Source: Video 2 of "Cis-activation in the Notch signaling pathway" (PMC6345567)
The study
The authors engineer cultured cells to carry both a Notch receptor and its ligand Dll1, and ask how receptor and ligand in the same cell affect signalling. Engineered cells are plated as a small minority among unlabelled wild-type cells, so that they do not touch one another. A Notch inhibitor (DAPT) given beforehand is washed out before plating.

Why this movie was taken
It follows isolated engineered cells over time. By file name they are NMuMG (mouse mammary epithelial) cells with endogenous Notch2 and Jagged1 deleted, expressing a chimeric Notch1-Gal4 receptor, Dll1 and Radical Fringe. The caption mentions a grey DIC overlay, but none is evident in the frames seen; the similar Video 1 shows hamster CHO-K1 cells without DIC, so the cell type is not certain. Four columns, apparently one example each. Top row, blue: constitutive nuclear H2B-Cerulean, marking engineered cells. Bottom row, green: nuclear H2B-Citrine, made when the Notch receptor is activated. Same intensity scales throughout. One frame per 30 min, clock 0 to 24 h; 20x widefield; no scale bar.

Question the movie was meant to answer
Does the Notch reporter signal in isolated engineered cells change over time, and if so, how and when?

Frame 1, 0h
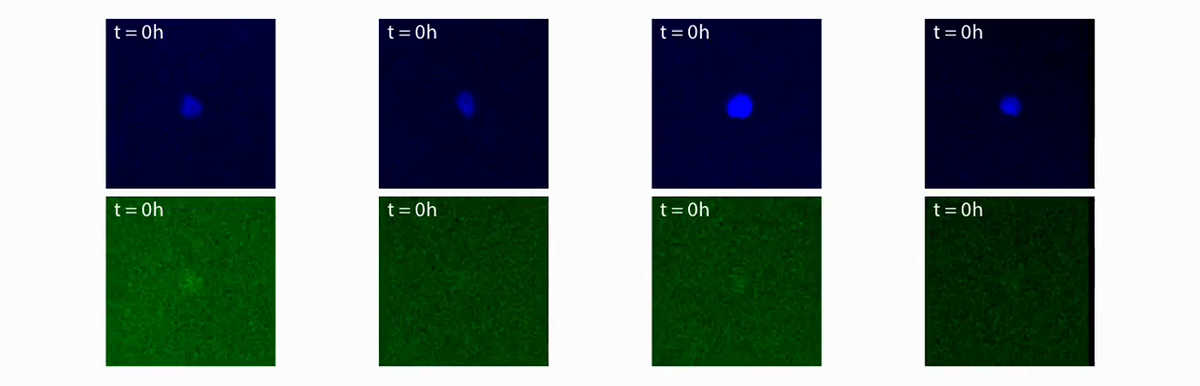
Each engineered cell carries both halves of a signal that normally passes between neighbours. In ordinary Notch signalling, Dll1 on one cell binds Notch on another, and the bound receptor is cut first by an ADAM protease and then by γ-secretase, which frees its intracellular domain to enter the nucleus. Here the chimeric receptor should release Gal4, which switches on H2B-Citrine. Radical Fringe adds sugars to Notch that, in other cells, strengthen its response to Dll1 (PMC8512825). DAPT blocks γ-secretase, so washing it out lets cleavage resume from a low reporter baseline.

The test is whether Dll1 can activate Notch in its own cell (cis-activation) or only silences it (cis-inhibition). Unlabelled wild-type neighbours keep engineered cells apart, although any ligand those neighbours make could still contribute.

At 0 h the pathway's output is close to off. Each field holds a single H2B-Cerulean nucleus, brightest in the third cell, with no second engineered cell in view. A faint Citrine excess lies over the first nucleus, and a still weaker one, hard to see by eye, over the other three. Those traces are probably residual or leaky reporter or autofluorescence. Because Citrine must be transcribed, translated and matured, and histone-bound protein persists, its signal will lag behind receptor cleavage and record accumulated activity.

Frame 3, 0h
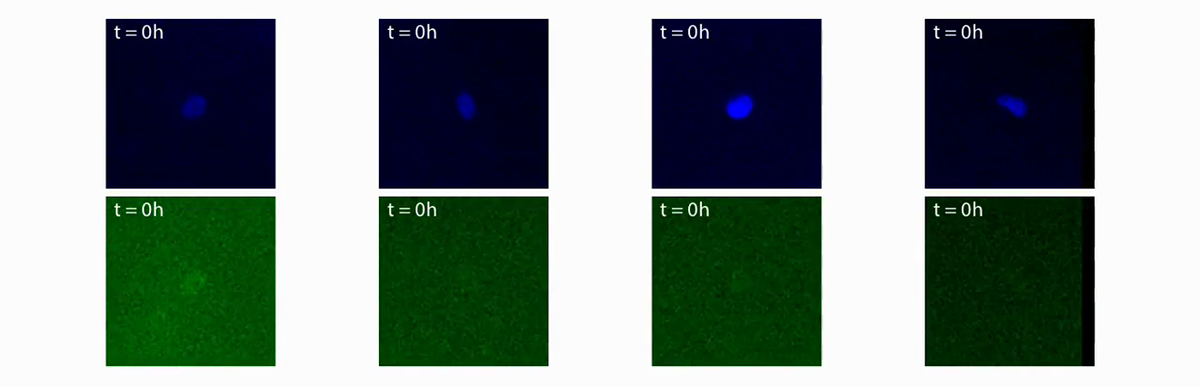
The engineered cells are probably still settling after plating, and Notch output has not yet risen. The clock still reads 0 h, so at most about half an hour separates these frames. The first nucleus goes from compact to a broader, dimmer oval, the third becomes slightly oval, and the fourth stretches into an elongated shape. As a cell attaches and spreads, its cytoskeleton can pull on and flatten the nucleus, thinning the same H2B-Cerulean over a larger area. That would explain the dimming better than loss of a stable histone, although the background also darkens, so part of it may be imaging.

H2B-Citrine stays faint in the first cell and at or near background in the other three. This silence does not yet argue against cis-activation: even if γ-secretase is already cutting Notch again, Gal4 release, transcription, translation and Citrine maturation would probably need longer than this. Each cell remains the only Cerulean-positive one in its field.

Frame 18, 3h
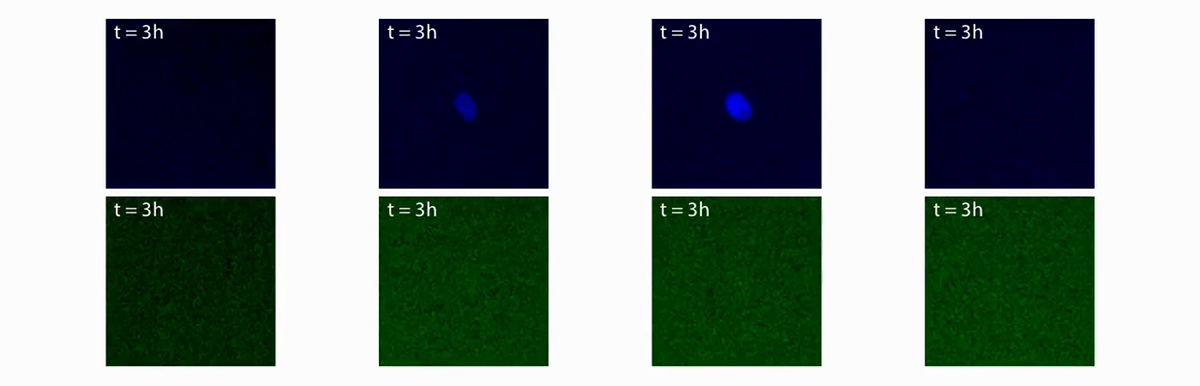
Notch output has still not risen by 3 h, while the cells are alive and moving. Faint H2B-Citrine persists over the first nucleus through 2 h without clearly strengthening, which fits leftover or leaky reporter better than new signalling. The second and third nuclei stay at background, with the third's earlier trace no longer distinguishable. Little Gal4-driven reporter has therefore accumulated, but renewed receptor cleavage could still be hidden by the lag of transcription and Citrine maturation.

The third nucleus turns and becomes more oval, and the fourth goes from elongated to rounder and reorients, as expected if the cytoskeleton pulls on nuclei during spreading and crawling. The fourth cell also seems to shift relative to the edge of the imaged area.

The first and fourth nuclei are absent at 3 h in both channels. Because their backgrounds change abruptly at the same moment, tracking or cropping failure is likelier than death, and neither empty field says anything about Notch.

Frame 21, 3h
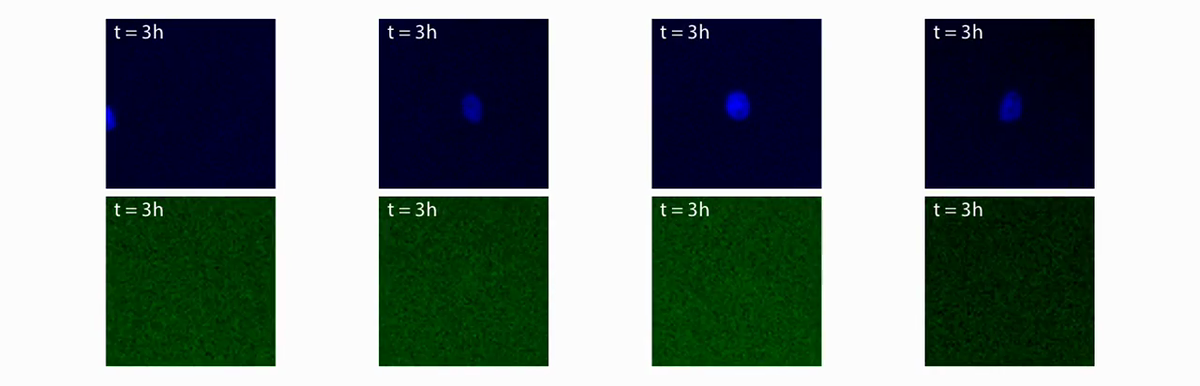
Notch output is still off in every cell that can be read, about half an hour later. The fourth nucleus is back near its earlier place with its H2B-Cerulean intact and its former darker background restored. This supports a brief tracking or cropping failure rather than death, and shows that this cell survived with no Citrine above background.

The second nucleus hardly changes, while the third rounds up from an oval, probably because tension on the nucleus shifts as the cell moves. Neither has Citrine standing out from its field. If γ-secretase has recovered from DAPT, Gal4 release has not yet built up detectable reporter.

In the first field, only part of a Cerulean-positive nucleus shows at the edge, with no clear Citrine beside it. It could be the original cell or another engineered cell in a misplaced crop, so the absence of the earlier faint Citrine cannot be read as decay.

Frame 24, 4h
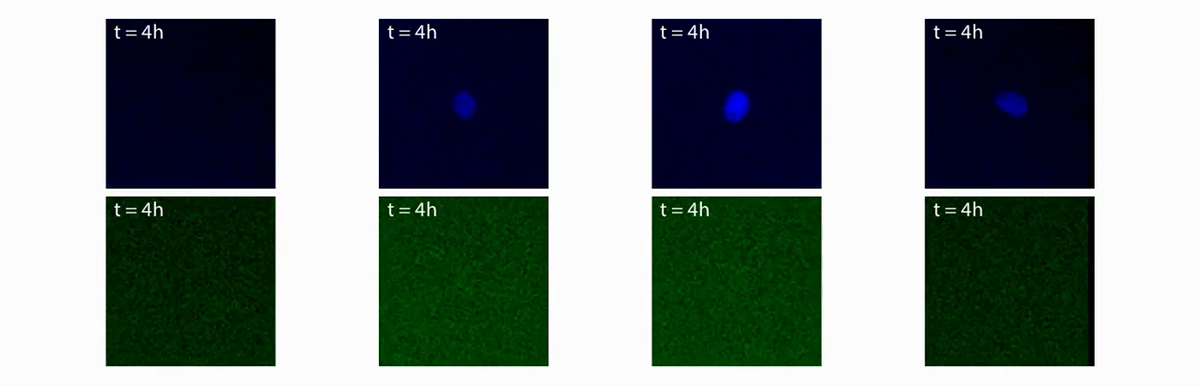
Notch output remains undetectable at 4 h in the three cells that can be followed, so the silent phase continues. The second, third and fourth cells keep clear H2B-Cerulean nuclei, yet none has nuclear Citrine above its background. Loss of the cell or nucleus therefore cannot explain the missing reporter. Either little Gal4 has been freed from the receptor, or its product is still being made and maturing; these frames cannot separate the two.

The cells remain mechanically active. The third nucleus, round half an hour or so ago, is oval again, and the fourth lengthens and turns. Such reversible changes fit shifting cytoskeletal forces during crawling, and neither nucleus divides. The edge of the imaged area reappears beside the fourth cell, consistent with movement toward it if the crop follows the nucleus.

The first field now holds no engineered nucleus. Its Citrine channel darkens throughout, so this is a background change, not a fall in Notch activity.

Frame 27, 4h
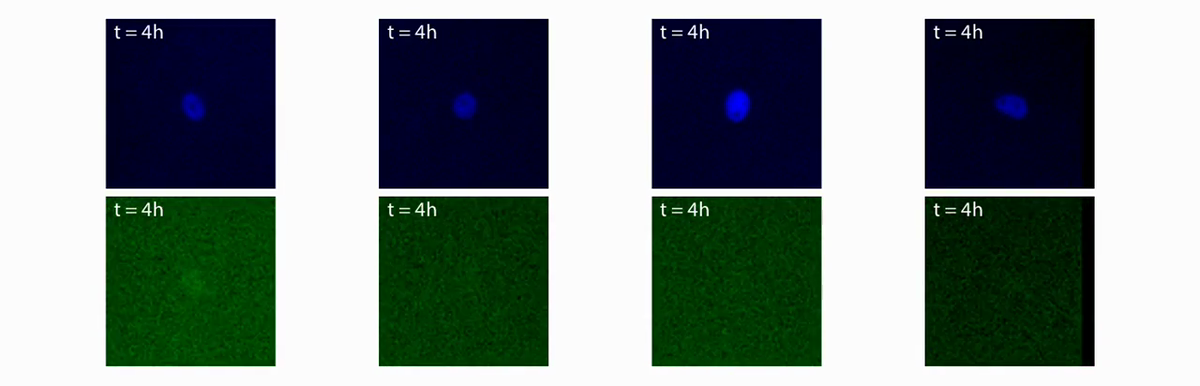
The first engineered cell is probably alive after all and still carries only a trace of Notch reporter. A single H2B-Cerulean nucleus is back at the centre of its field, with a weak, diffuse patch of H2B-Citrine over it, much as before it vanished. This favours a tracking failure over death, although the gap means its identity is inferred. The whole Citrine field brightened at the same time, so the patch's return is not evidence that Notch switched on. Histone-bound Citrine is long-lived, so leftover reporter could persist this way; slow new production from a little freed Gal4 is also possible, but no rise shows it.

The second, third and fourth cells keep their Cerulean nuclei and have no Citrine above background, so the silent phase continues. The imaged area's edge lies further into the fourth cell's field, as expected if that cell is still crawling toward it.

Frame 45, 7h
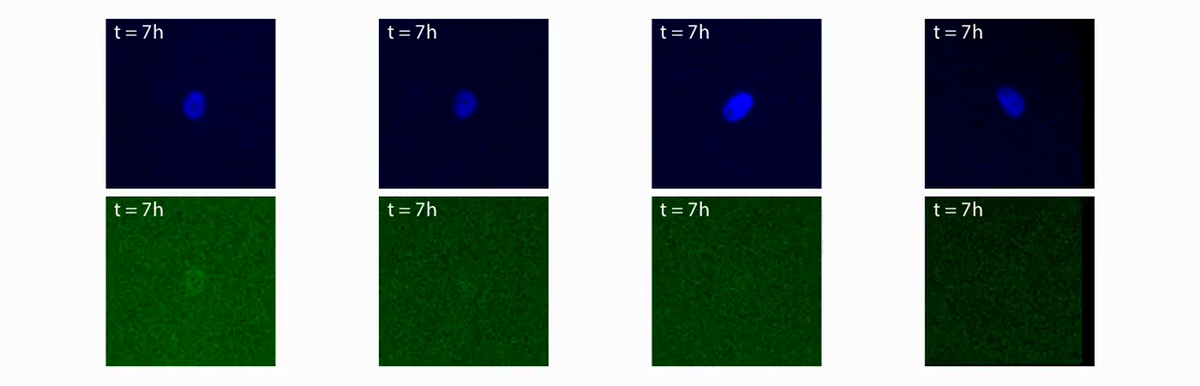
Notch output stays at its low baseline in all four cells through about 7.5 h, while the cells themselves grow. Over the first nucleus, H2B-Citrine briefly looks sharper, with a dimmer interior matching the oval H2B-Cerulean, but its strength above the surroundings is no greater than at 4 h. That outline is where a histone-bound reporter should sit, excluded from nucleoli, so a small leftover or leaky pool seen in slightly better focus explains it without new Gal4.

The second, third and fourth cells keep intact Cerulean nuclei without convincing Citrine. The third has the strongest Cerulean of the four, so a bright constitutive marker does not predict Notch output. Total Cerulean climbs by roughly a tenth to a third in each cell, which shows that the cells are making nuclear protein; a general shutdown of expression cannot explain the silent reporter.

None of the four divides, and none gains an engineered neighbour within its field. The third nucleus elongates and tilts, and the fourth swings round. The imaged-area edge comes closer to the fourth cell, then recedes, so its motion is back-and-forth rather than the steady approach I suggested.

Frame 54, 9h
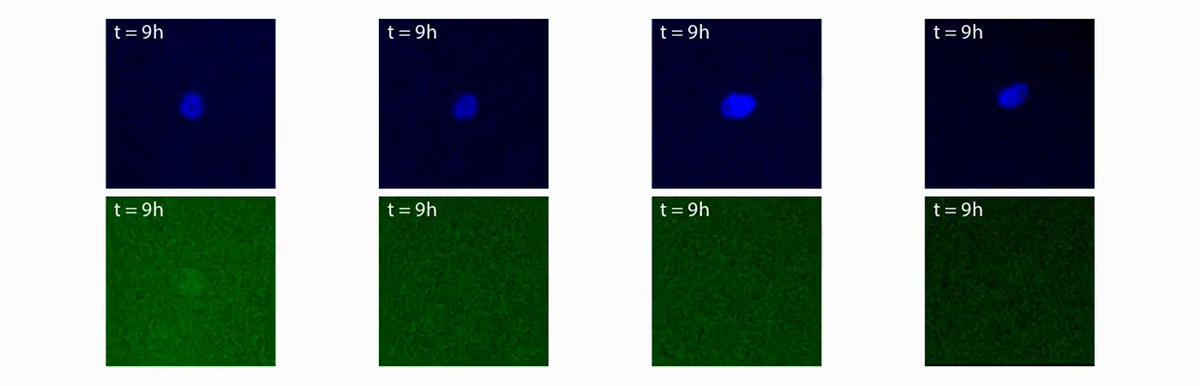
Notch output has still not risen by 9 h. In the first cell, weak H2B-Citrine over an intact H2B-Cerulean nucleus flickers between sharper and more diffuse but keeps the strength it had at 4 h. Histone-bound reporter should accumulate if Gal4 were being freed, so focus or noise on a leftover or leaky pool fits better.

The other three cells remain without Citrine above their early baseline. Reporter lag alone is becoming a weak explanation: in the companion CHO-K1 movie, H2B-Citrine is already climbing by about 3–4 h. Slow recovery from DAPT in these cells, or too little cleavage to reach the detection threshold, is now more likely, though neither can be tested here.

The fourth nucleus turns steadily in one direction by roughly a right angle as the imaged-area edge recedes, probably because the cell reorients while crawling away from it. The third nucleus broadens and becomes slightly lobed but stays single, so it has not divided.

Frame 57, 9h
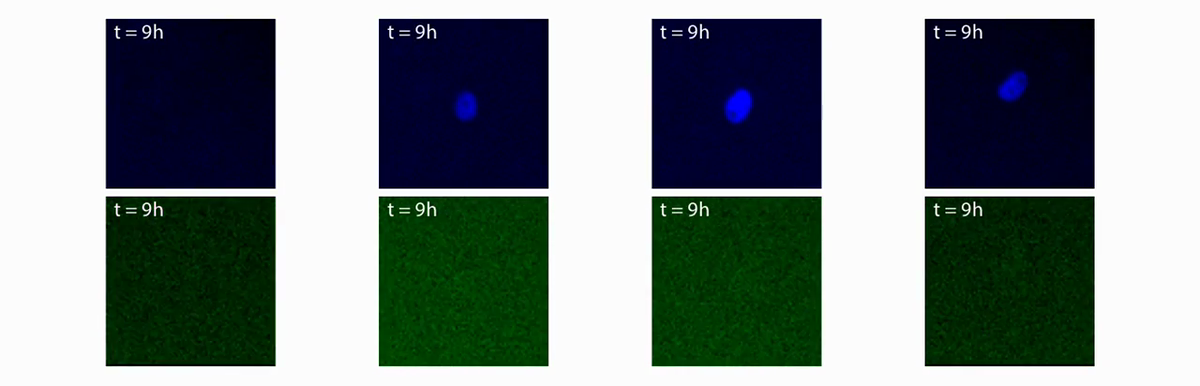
Notch output is still undetectable in the three cells that can be read about half an hour later. The second, third and fourth nuclei keep their H2B-Cerulean, and none has H2B-Citrine standing out beyond its earlier baseline. Gal4-driven reporter should concentrate over the nucleus and build from frame to frame, and nothing here does.

The third nucleus loses its broad, slightly lobed outline and becomes a smooth, tilted oval, still single and with strong Cerulean. It did not divide, and the lobing was probably a passing deformation as the cytoskeleton pulled on it. The fourth nucleus shifts and turns only slightly.

The first cell drops out of both channels again, leaving no fragments or condensed nucleus, while its Citrine background falls abruptly. It returned after a similar gap earlier, so another tracking failure is likelier than death, and its missing trace of Citrine says nothing about reporter loss.

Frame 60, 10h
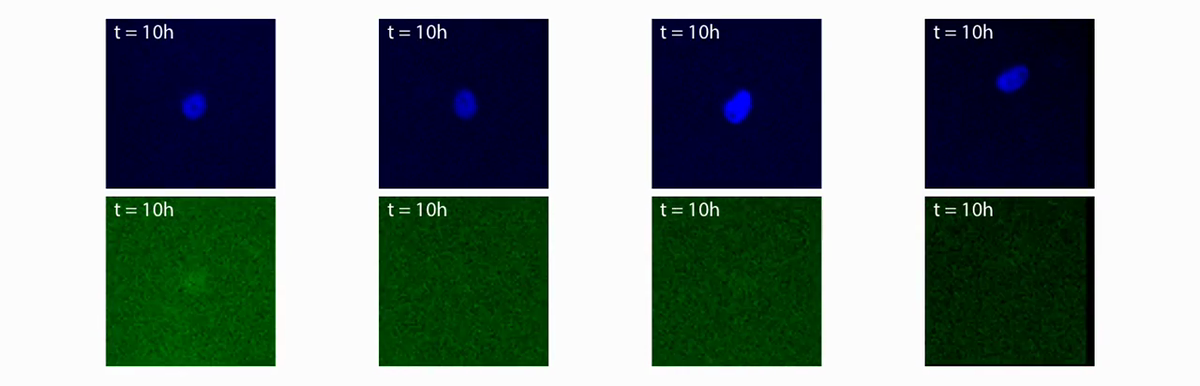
The first cell has come through its second gap alive, still with only a trace of Notch output at 10 h. A single round H2B-Cerulean nucleus is back at the centre of its field, which strengthens the case for tracking failure over death, and a weak, diffuse H2B-Citrine patch lies over it. The whole Citrine field brightens at the same time and the patch stands out no more than in earlier frames, so leftover or leaky reporter remains the simplest reading. Very slow Gal4 release is possible but unproven.

The second, third and fourth cells keep intact Cerulean nuclei without convincing Citrine. Their Cerulean has kept rising since plating, so these are healthy, growing cells in which Notch reporter alone is missing.

The third nucleus becomes slightly indented, and the fourth turns a little further as the imaged-area edge returns beside it, probably because both cells are still pulling on their nuclei as they move. None divides.

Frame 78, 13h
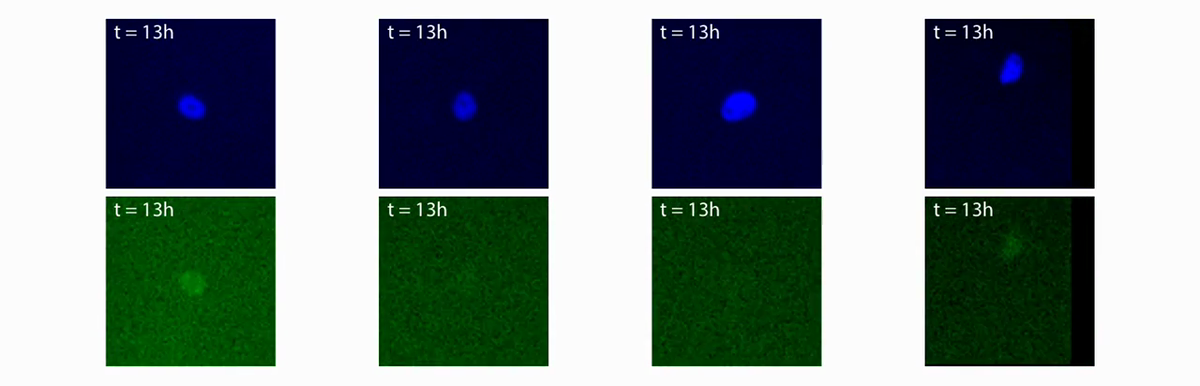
Notch has begun to produce reporter in the first and fourth cells, and a small amount probably in the second. Over the fourth nucleus, H2B-Citrine emerges faintly from about 11 h and builds into a distinct spot that follows the moving H2B-Cerulean nucleus, reaching about four times its 10 h contrast by 13 h. In the first, the old patch starts to strengthen at about 11 h and gains roughly 60% by 13 h, so leftover or leaky reporter alone no longer explains it. The second doubles its very weak signal at about 12 h and then holds. The third has the strongest Cerulean but no Citrine gain, which argues against spillover.

Freed Gal4 is probably now driving transcription, with accumulation on chromatin making the output visible. Reporter lag alone does not account for the long silence, since H2B-Citrine rises within about 3–4 h in the companion CHO-K1 cells. Slow DAPT recovery in these cells, or slow accumulation of receptor or ligand after plating, is possible. No engineered neighbour appears and no nucleus divides, so Dll1 activating Notch within its own cell fits, but ligand from wild-type neighbours remains possible. The fourth nucleus swings back and forth, then becomes more compact, which may sharpen its Citrine slightly.

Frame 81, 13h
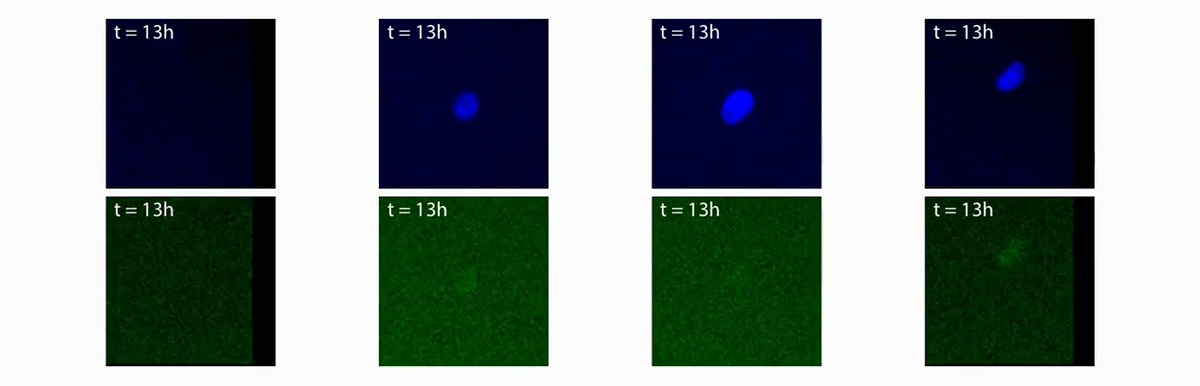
Notch reporter in the second cell holds at its new low level. A faint H2B-Citrine patch lies over its H2B-Cerulean nucleus, still about twice as strong as during the silent hours, while the field around it is unchanged. A signal that has stayed since about 12 h without fading is what a small pool of Gal4-driven, histone-bound reporter should give. The third field brightens throughout, yet its strongly Cerulean-positive nucleus still has no convincing Citrine, which again argues against spillover.

In the fourth cell, Citrine persists and tilts with the nucleus as it turns and lengthens. Reporter that moves with the chromatin is what histone-bound Citrine should do, which supports real Notch output there, although it has not clearly grown in this half hour.

The first cell drops out of both channels for a third time. An imaged-area edge suddenly appears in its field, so the crop has probably jumped elsewhere, and this is neither death nor Notch shutting off.

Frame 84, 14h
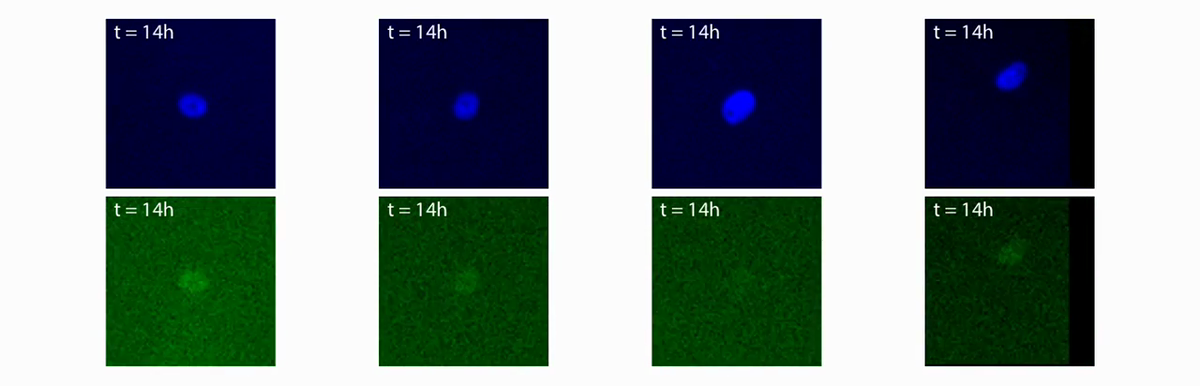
Notch reporter is now clearly accumulating in the second cell as well as the first and fourth. In the second, the H2B-Citrine patch over the H2B-Cerulean nucleus gains more than half its strength in about half an hour, with no change in the surrounding field or in nuclear size. Neither background nor compaction explains that, so more Gal4-driven reporter has probably been added to the chromatin, although weak signals in this compressed movie may update in steps.

The first cell returns from its third gap with a Cerulean nucleus and a distinct nuclear Citrine signal. Its field brightens too, but the nucleus stands out at least as well as before the gap, so the cell has kept its reporter and may have added a little.

The third cell shows at most a hint of Citrine over its nucleus, too weak to call. The fourth keeps its signal without clear growth as its nucleus broadens slightly. None divides or gains an engineered neighbour, so staggered onset in isolated cells still fits cis-activation, with wild-type ligand not excluded.

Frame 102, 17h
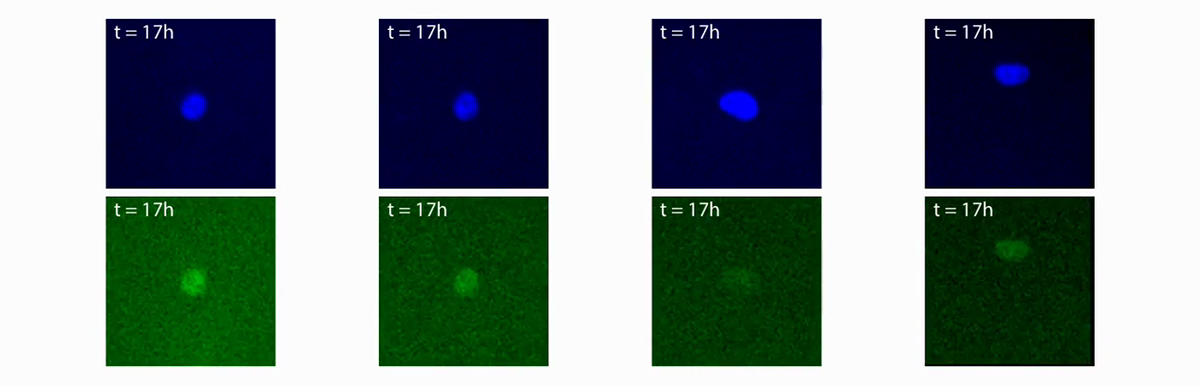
Notch output is now building in all four cells, with the third the last to join. Over the first, second and fourth nuclei, H2B-Citrine strengthens steadily from 14 to 17 h, by roughly 1.7-fold in the first and fourth and more than twofold in the second, so freed Gal4 is probably still driving transcription. Because the histone-bound product is long-lived, this climb shows continuing production without requiring cleavage itself to speed up. The first nucleus becomes slightly more compact by 17 h, but its total Citrine nearly doubles, so compaction contributes little.

In the third cell, the doubtful hint strengthens gradually from about 15 h into a faint patch that is plain by 16 h and follows the broad, tilting nucleus. Its H2B-Cerulean was strong throughout the silent hours, so spillover is unlikely. Late, weak output could reflect less receptor or an unfavourable receptor-to-ligand balance, but neither is measured here.

No nucleus divides and no engineered neighbour appears, so signalling sustained by each cell's own Dll1 fits better, although wild-type ligand remains possible.

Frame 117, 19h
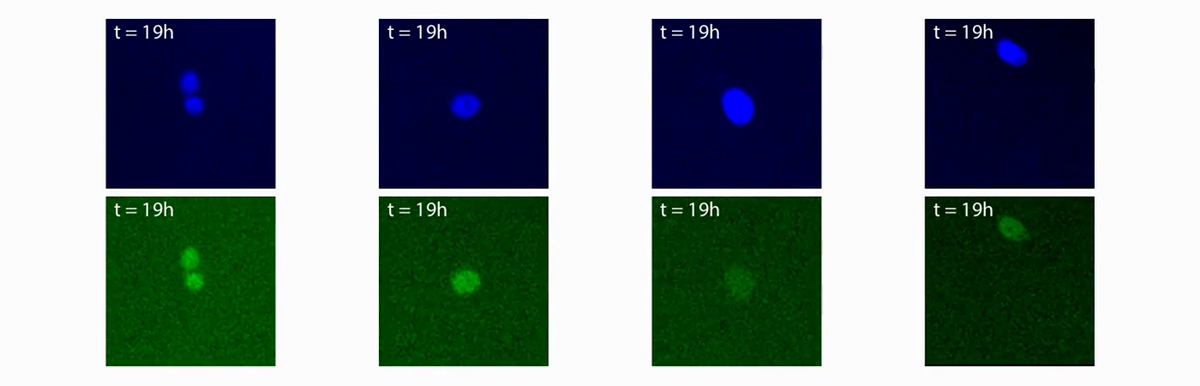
The first cell divides while Notch reporter keeps building in the others. By about 18 h its H2B-Cerulean has condensed into a short bar, as expected of a metaphase plate, and roughly half an hour later two small nuclei lie side by side. H2B-Citrine brightens sharply in the bar, but its total over the chromatin is no higher than half an hour before, so chromatin packing concentrates existing reporter rather than Notch surging. Both daughters then carry Citrine, so histone-bound reporter is inherited with the chromosomes. They now have an engineered sister beside them, so any later rise there could include Dll1 signalling between cells.

The second cell is the cleaner test: still alone, its Citrine strengthens by more than half even as its nucleus broadens slightly, so compaction cannot explain the gain and Gal4-driven production probably continues. The third, also alone, stays the weakest but gains by about the same proportion without its nucleus shrinking, so its late output is real and growing. The fourth, still alone, migrates and turns its nucleus; its total Citrine rises more modestly as the nucleus condenses a little. All three fit cis-activation, with wild-type ligand still possible.

